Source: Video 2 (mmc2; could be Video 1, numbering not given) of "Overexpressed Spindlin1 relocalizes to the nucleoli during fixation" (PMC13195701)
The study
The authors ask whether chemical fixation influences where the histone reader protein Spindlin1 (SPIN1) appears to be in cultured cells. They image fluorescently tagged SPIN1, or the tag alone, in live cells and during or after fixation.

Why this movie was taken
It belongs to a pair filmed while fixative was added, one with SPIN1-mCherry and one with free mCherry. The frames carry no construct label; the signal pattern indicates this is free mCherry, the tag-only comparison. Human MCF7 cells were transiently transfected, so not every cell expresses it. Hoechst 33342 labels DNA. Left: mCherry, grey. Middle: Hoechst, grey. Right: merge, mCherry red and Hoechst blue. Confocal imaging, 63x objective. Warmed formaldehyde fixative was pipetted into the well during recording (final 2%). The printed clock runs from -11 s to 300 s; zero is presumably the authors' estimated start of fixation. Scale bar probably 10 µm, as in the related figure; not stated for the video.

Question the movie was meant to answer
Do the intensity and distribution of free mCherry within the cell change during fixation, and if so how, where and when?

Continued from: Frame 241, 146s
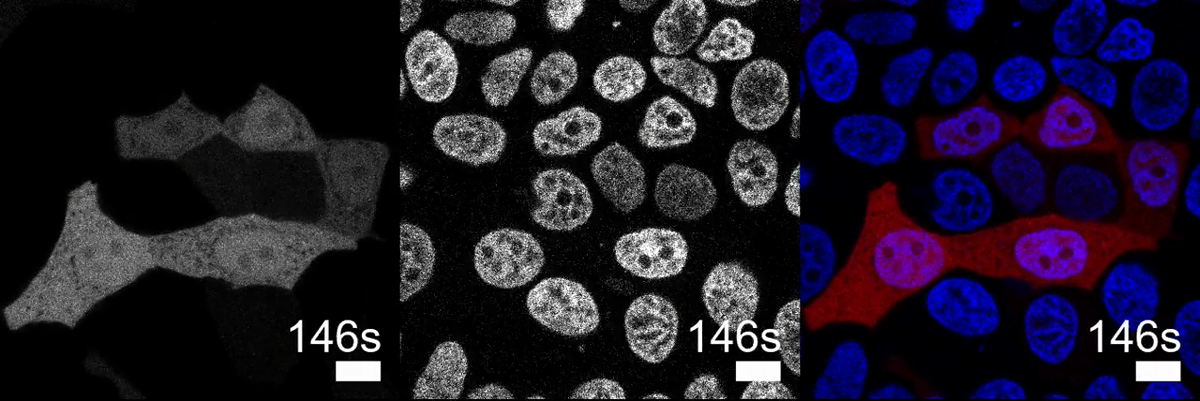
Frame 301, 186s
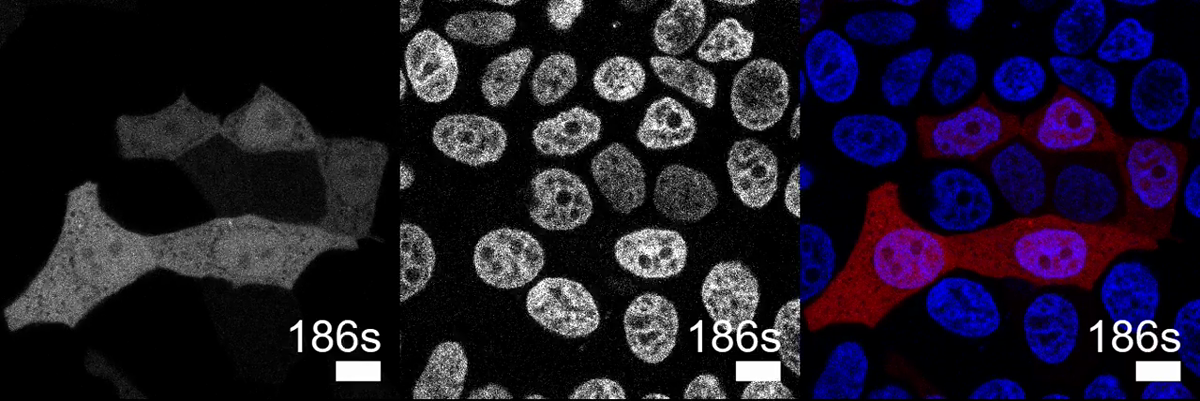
The cells keep free mCherry in both nucleus and cytoplasm at 186 s, with no further dimming, so three minutes of nominal fixation has produced no large move into either compartment. Right up to 178 s the right bright cell holds its slightly paler nucleus, mCherry-poor nucleoli and mottled cytoplasm almost unchanged, which extends the steady state and gives no sign of continuing leakage.

By 186 s the nuclei have changed modestly: the right cell's nucleoli look slightly smaller, the non-expressing nucleus above the pair partly fills its notch, and the lower neighbour's Hoechst-poor streaks become patchier. A small shift of the optical section explains these together better than nucleolar or chromatin remodelling.

The cytoplasm also looks grainier, but Hoechst does too, so I would not call this mCherry clustering. The small bright spot at the right cell's upper margin becomes clear again from about 178 s. It was already there at -11 s and at several scans since, so it is a lasting vesicle or aggregate cut at some depths, not a product of fixation.

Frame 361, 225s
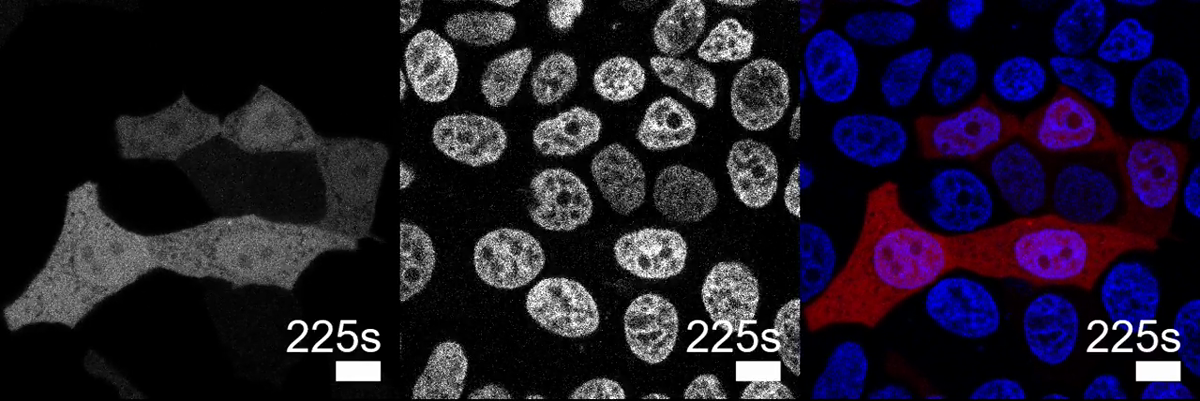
The cells keep free mCherry in both nucleus and cytoplasm to 225 s, with no further dimming and no visible move into either compartment. The expressing cells hold their outlines, so the tracer's distribution between nucleus and cytoplasm seems to tolerate nearly four minutes of nominal fixation.

The right bright cell's nucleus has come slightly closer to its cytoplasm, the ratio drifting from about 1.18 at 146 s to 1.14. Its Hoechst-poor nucleolar holes shrink gradually over the same time and the notch in the non-expressing nucleus above the pair stays partly filled. A slow drift of the section, probably toward the dish, could produce all three; since total mCherry is steady, there is no need to invoke export from the nucleus.

The small bright spot at the right cell's upper margin stays in place to within about 0.3 µm from 186 to 225 s. That would fit a vesicle or aggregate held in crosslinked cytoplasm, but a docked vesicle in a live cell could also stay put, and it says nothing about whether soluble mCherry is immobilised.

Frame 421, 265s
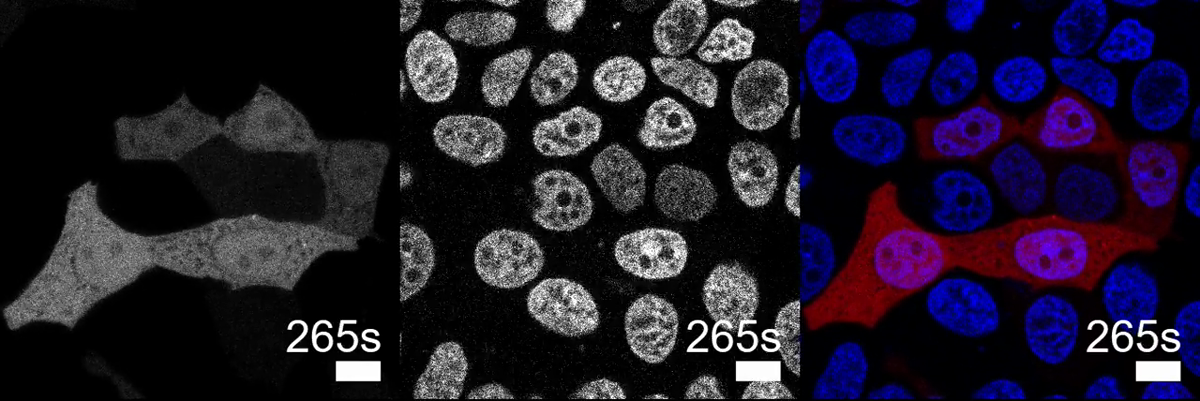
The cells still keep free mCherry in both nucleus and cytoplasm at 265 s, with no further loss and, if anything, a few percent more signal in most of them. This again argues against continuing leakage or bleaching. The right bright cell's nucleus stays only slightly paler than its mottled cytoplasm, at a ratio of about 1.14, the same as at 225 s.

That cell's Hoechst-poor nucleoli become somewhat clearer from about 249 s, the notch in the non-expressing nucleus above the pair reopens slightly, and the flat process at the lower edge fades. These fit a small return of the section toward mid-nucleus. The spot at its upper margin fades by about 237 s while another, roughly 5 µm further along the margin, becomes clear, having been seen earlier at about 119-154 s. These are probably two fixed bodies at different depths rather than one moving vesicle.

Nucleoli remain mCherry-poor, though less so than before fixative, and cell outlines hold. Crosslinking probably contributes to the stability by now, but only a mobility test such as photobleaching recovery could show whether mCherry is immobilised.

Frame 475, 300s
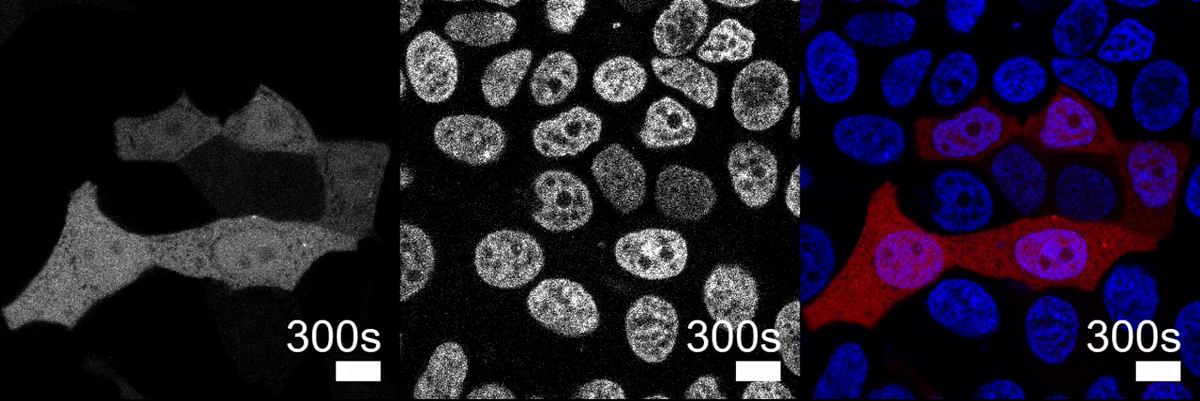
The cells end the recording with free mCherry in both nucleus and cytoplasm at about 45-50% of its starting level, and no net transfer is visible from 265 to 300 s. The right bright cell's nucleus is now only about 1.1 times its mottled cytoplasm, close to its value before fixative. The spot that has marked its upper margin since about 237 s stays put, and another toward its thin end becomes clearer from about 265 s, too local to count as redistribution. The grainier look at 300 s affects Hoechst too, so it is not clustering.

Over the whole movie, mCherry halves within about 90 s of fixative arrival and then stays level for over three minutes. Scanning continued throughout, so bleaching is not the main cause. In the companion movie SPIN1-mCherry, which stays nuclear, dims to about 60% on the same time course, which favours an effect on the fluorophore over leakage; formaldehyde quenching of fluorescent tags is known from other work (PMC9817179).

Fixation thus dims the tag with little net shift between nucleus and cytoplasm, but mCherry remains less excluded from nucleoli than at the start. A nucleolar gain of SPIN1-mCherry beyond the nucleoplasm would exceed what the tag does alone.

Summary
Free mCherry is a small protein that should diffuse through cytosol and nuclear pores, so it reports general effects of fixation rather than chromatin binding. At -11 s it fills nucleus and cytoplasm nearly equally in cells of very different expression, and is depleted in nucleoli (about 0.5-0.6 of the nucleoplasm) and small cytoplasmic bodies. From about -3 s, as fixative presumably arrives, Hoechst rises in every nucleus, to about 4.5-fold by 8-12 s, and then holds. mCherry dims in both compartments from about 0 s, with a time constant near 25 s, to roughly half by 88 s, then stays level to 300 s. Nucleolar exclusion weakens within the first half minute and settles at about 0.7-0.8. In the right bright cell the nucleus becomes slightly paler than the cytoplasm (ratio 1.08 to about 1.18 at 103-143 s) and drifts back to about 1.1 by 300 s. Cell outlines hold. Focal drift at 4-20, 43-111 and after 178 s changes nuclear detail. The frames do not show crosslinking directly or tell mobile from immobilised mCherry.

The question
Largely answered. Intensity falls by 50-57% in bright, moderate and faint expressors alike, all within about 90 s. Bleaching is not the main cause, because scans before the fixative and after 88 s show almost no loss. Leakage is not excluded, but the nuclear SPIN1-mCherry of the companion movie dims to about 60% on the same time course, which favours an effect of fixative on the fluorophore; quenching by formaldehyde has been noted for other tagged proteins (PMC9817179). Distribution between nucleus and cytoplasm is largely preserved: the left bright cell changes by only a few percent, and the right cell's gain is reversible. The bright cell above the pair ends with a more distinctly pale nucleus, so modest cytoplasmic loss or deformation there remains possible. The clearest lasting change is in nucleoli, which remain mCherry-poor but less so, even when Hoechst shows them cut as cleanly as before. Clipped early signal in the brightest cells and the lack of a medium-only control limit precision.

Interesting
1. Hoechst rises about 4.5-fold, and in the -3 s scan the later-scanned nuclei have gained most, so the change probably began during that scan. The companion movie repeats both. Confidence is high that fixative addition, not focus, drives it; whether through dye entry, blocked efflux or altered fluorescence is open. Test with medium-only addition, dye-free medium and efflux inhibitors.

2. Nucleoli lose part of their mCherry exclusion in five cells. Fixative may loosen their packing or trap tracer there, or nucleolar mCherry may dim less. In the companion movie SPIN1-mCherry goes further, from level with the nucleoplasm to about 1.4-1.7 times it in most nucleoli. Part of that shift may be general to fixation, but free mCherry never exceeds the nucleoplasm. Confidence is moderate to high in the change, low in the cause. Test with z-stacks, lifetime imaging and FRAP.

3. Two adjacent nuclei in the faint mCherry region below the upper expressors stay at about half their neighbours' Hoechst signal before and after the roughly fivefold rise. Stronger efflux would be expected to even out if fixation stopped the pumps, so less DNA, looser chromatin or a different height are also plausible. Test with post-fixation DNA staining and integrated z-stacks.

